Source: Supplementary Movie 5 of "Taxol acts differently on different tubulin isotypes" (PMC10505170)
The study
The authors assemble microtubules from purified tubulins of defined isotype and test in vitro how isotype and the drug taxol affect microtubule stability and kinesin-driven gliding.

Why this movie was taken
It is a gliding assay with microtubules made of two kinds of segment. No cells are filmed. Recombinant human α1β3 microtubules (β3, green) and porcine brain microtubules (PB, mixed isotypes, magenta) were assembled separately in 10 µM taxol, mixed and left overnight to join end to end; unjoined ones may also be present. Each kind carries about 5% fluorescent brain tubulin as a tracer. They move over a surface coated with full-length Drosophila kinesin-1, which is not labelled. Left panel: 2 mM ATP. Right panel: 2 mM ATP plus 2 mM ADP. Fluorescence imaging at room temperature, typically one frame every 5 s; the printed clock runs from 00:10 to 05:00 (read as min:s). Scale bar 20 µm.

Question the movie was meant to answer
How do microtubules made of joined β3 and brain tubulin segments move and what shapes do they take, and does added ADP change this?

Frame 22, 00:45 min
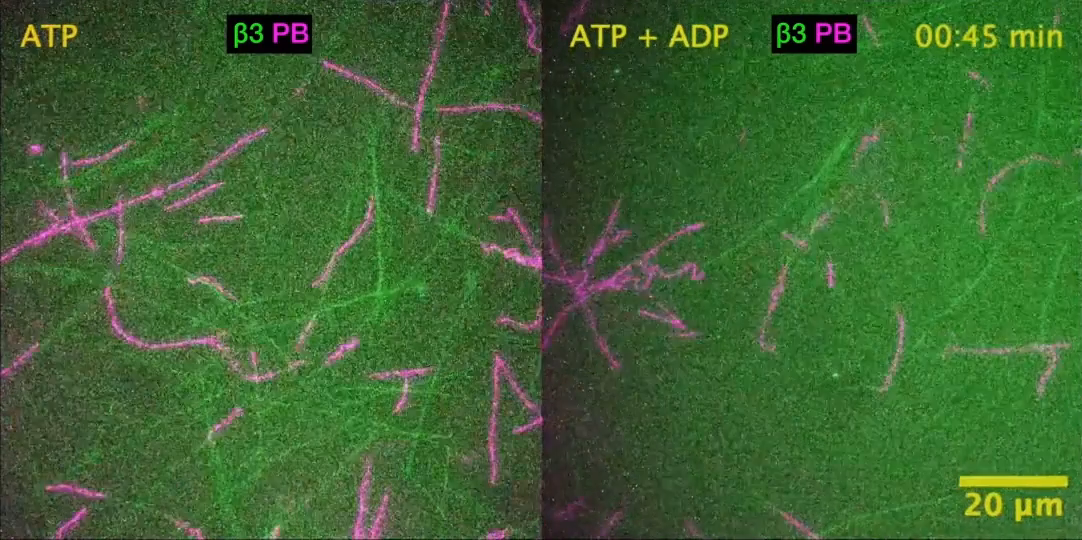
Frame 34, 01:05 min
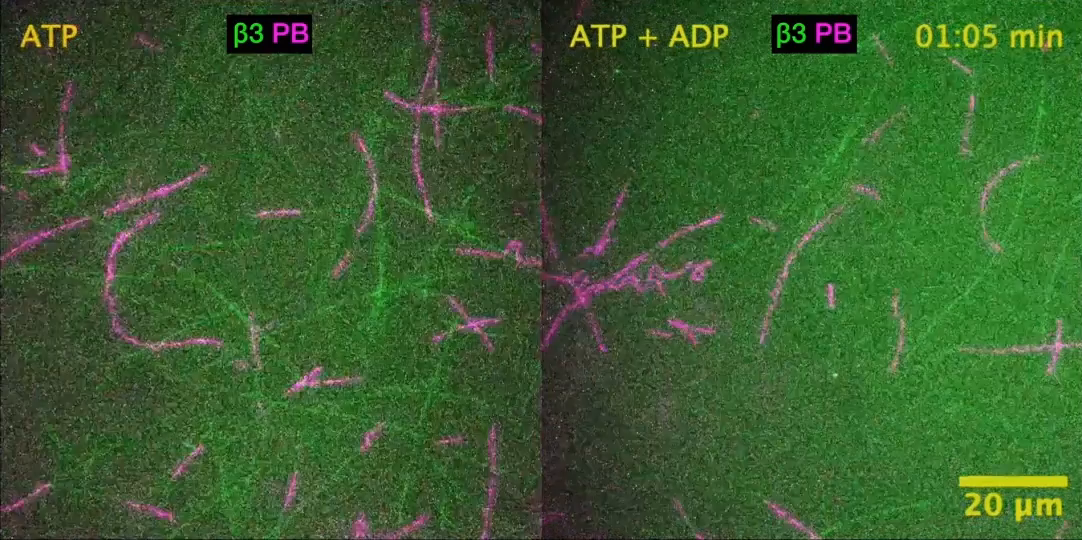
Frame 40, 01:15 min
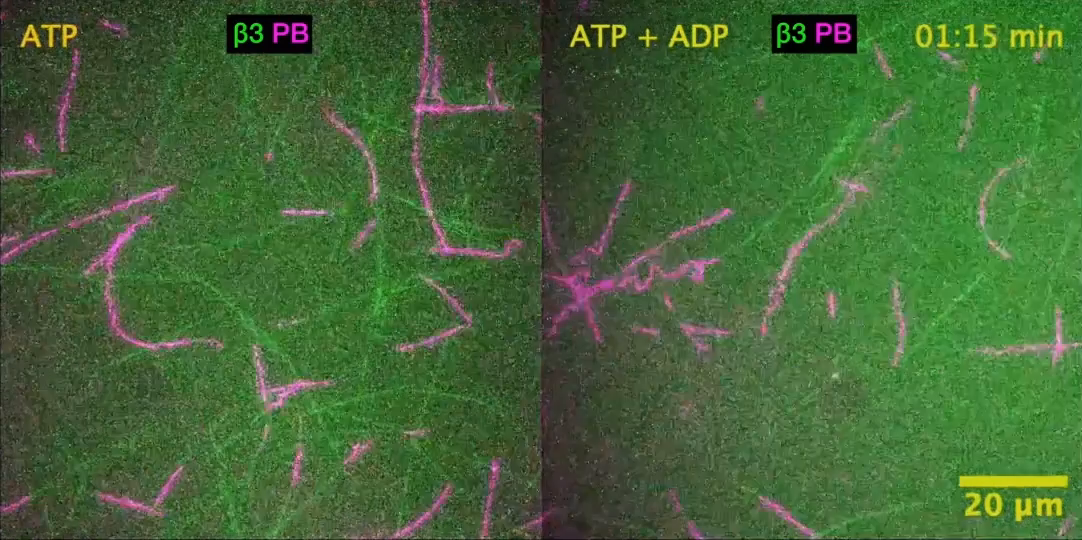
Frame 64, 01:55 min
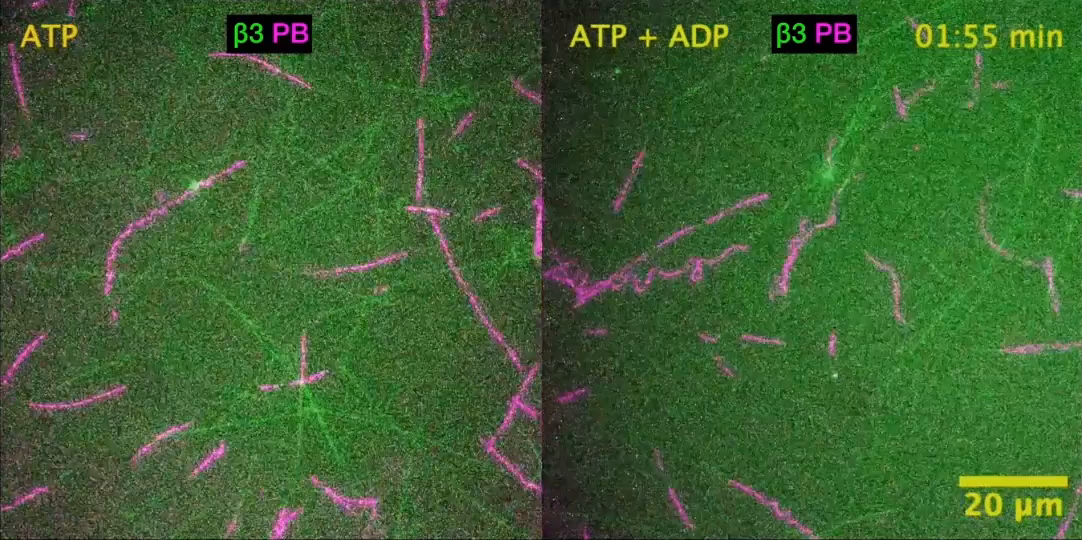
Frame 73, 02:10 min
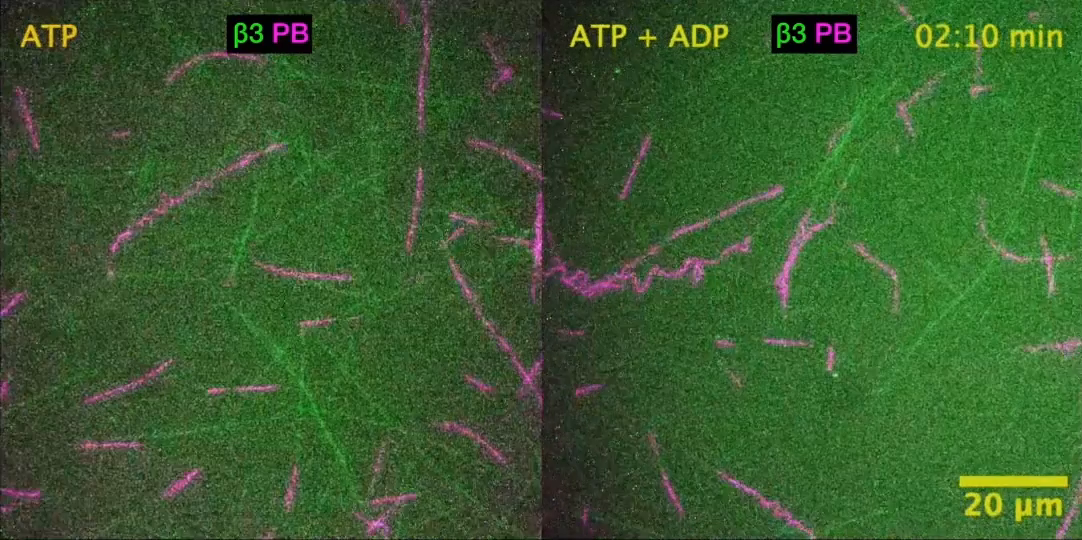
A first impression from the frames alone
Two neighbouring brain-tubulin arms behave oppositely: the one that continues into a β3 thread crumples, the other stays straight. Seen: both arms leave the same starburst and head the same way under the same nucleotide. The straight arm glides at about 0.2 µm/s. The other is wavy by about 00:45 and stays crumpled to the end; a β3 thread continues from its front, which creeps at about 0.1 µm/s. Its rear keeps arriving, and the β3 ahead recedes as the front advances. Inference: a slower β3 segment in the lead brakes the brain segment behind it, so motors put that segment under compression. The neighbour is an internal control against a general surface or ADP effect. Entanglement with the β3 bundle or a poorly moving front remains possible, and this is one filament.

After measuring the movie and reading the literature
Brain-tubulin filament squiggles behind slower β3 lead
In one filament a fast brain-tubulin stretch trailing a slower β3 stretch is thrown into loops, while one neighbour with brain tubulin in front glides straight, which the movie's own caption and a figure of the paper already show.

What could not be tested comes first. Force was not measured, filament polarity is unmarked, and the share of β3-led filaments that crumple could not be counted in these crowded panels. Everything below rests on one wavy arm and one straight neighbour.

In this gliding assay kinesin-1 on glass pushes microtubules built from slow β3 and faster brain-tubulin (PB) pieces. The first reader saw one PB arm crumple under ATP+ADP while a neighbour stayed straight, and suggested that a slow β3 leader compresses the crumpled one.

The pixels bear out the contrast. The straight arm's front moves at 0.194 µm/s and the wavy front at 0.135; the wavy rear, measured later, moves at 0.168 or more. Green lies just ahead of the wavy front in 22 of 22 time points, against 8 of 22 for the straight one, although weak magenta is also present there. The paper's speeds under ATP+ADP are 142 nm/s for β3-leading, 180 for PB-leading and 216 for PB alone, so both arms fit their apparent composition. One similar filament is visible in Movie 4.

Two details change the reading. Three loops stay fixed on the surface while the filament slides through them. Much of the shape is therefore a path being followed, not continuous crumpling. The front also paused where one loop formed, so a sticky spot or the bundle may have contributed. And the neighbour is probably not all brain tubulin: its first gap, usually about 2.3 µm, holds green and no magenta in the moving frame, with no green ahead of its front. The gap was missed at one time point and nearly closed at another, and the second gap is less clear. The neighbour still argues against a general ADP or surface effect, but it compares what leads, not joined with unjoined.

Some measurements went against the reading. An automatic survey did not separate the two panels in waviness (13 of 148 against 20 of 144 observations), and tight loops could not be traced, so excess length is unknown.

The core finding is the authors' own. The movie's caption states it, the Results offer the same force balance as a hypothesis, and Fig. 4e appears to show these two arms. Bending behind stuck tips and kinesin-driven buckling are established. What remains is small: loops fixed in place, and one short β3 insert without crumpling. A test would use brightly labelled filaments of known polarity and block length, tracking front, junction and rear together.

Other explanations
(a) Bundle entanglement or a sticky spot slows the front (about 24%). For: the pause and pile-up at x≈700 px; pinned leading tips are known to give strong bending. Against: the front then advances steadily at 0.135 µm/s and a further loop appears at x≈745 px. The two causes could act together; this movie cannot separate them.

(b) General ADP or surface effect (about 3%). Against: the one neighbour is straight in the same place; median contour/chord is 1.02 in both panels (weak survey).

(c) Two unjoined filaments aligned by chance (about 2%). Against: green stays directly ahead of the moving front in 22 of 22 time points. A stationary β3 filament that the front glides along would also give this, so it is not excluded; against that, no green thread is left visible beside the arm behind the front.

(d) Drift, splice or display artefact (<1%). Against: checks.

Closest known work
Nearest: PMC10505170 (source, opened): same filament, same explanation, population speeds. Left as new: only the fixed position of three loops and the green-filled gap in one neighbour.

PMC9719553 (opened, passages): pinned leading tips on kinesin give strong bending, and the shape of gliding filaments is set by fluctuations of the advancing tip; no segments of different speed.

PMC13159159 (opened, passages): kinesin buckles microtubules fixed at the minus end; immobile anchor instead of a slow leader.

PMC4657045 (opened, passages): kinesin density sets the buckling mode under external compression.

PMC12056559 (abstract only): simulated pinned filaments that beat or rotate.

PMC8866476 (abstract only): path versus filament persistence length in gliding.

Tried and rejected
Green kymographs along both arms were dominated by stationary structure, so fronts were tested in the moving frame instead. Minimum-cost tracing cut across closed loops, so excess length over time was not obtained. Shift correlation of the straight arm was ambiguous (best shifts from -4 to 30 px, not proportional to time), so that test lacks a clean moving control; its motion rests on the kymograph and edge track. The automatic sinuosity survey did not separate ATP from ATP+ADP (13 of 148 against 20 of 144). Counting β3-led and brain-led filaments by eye in green-magenta overlays was not reliable; a second PB piece in the ADP panel (x≈790, y≈250) also has green at its front and looks bunched, but could not be followed as one filament.

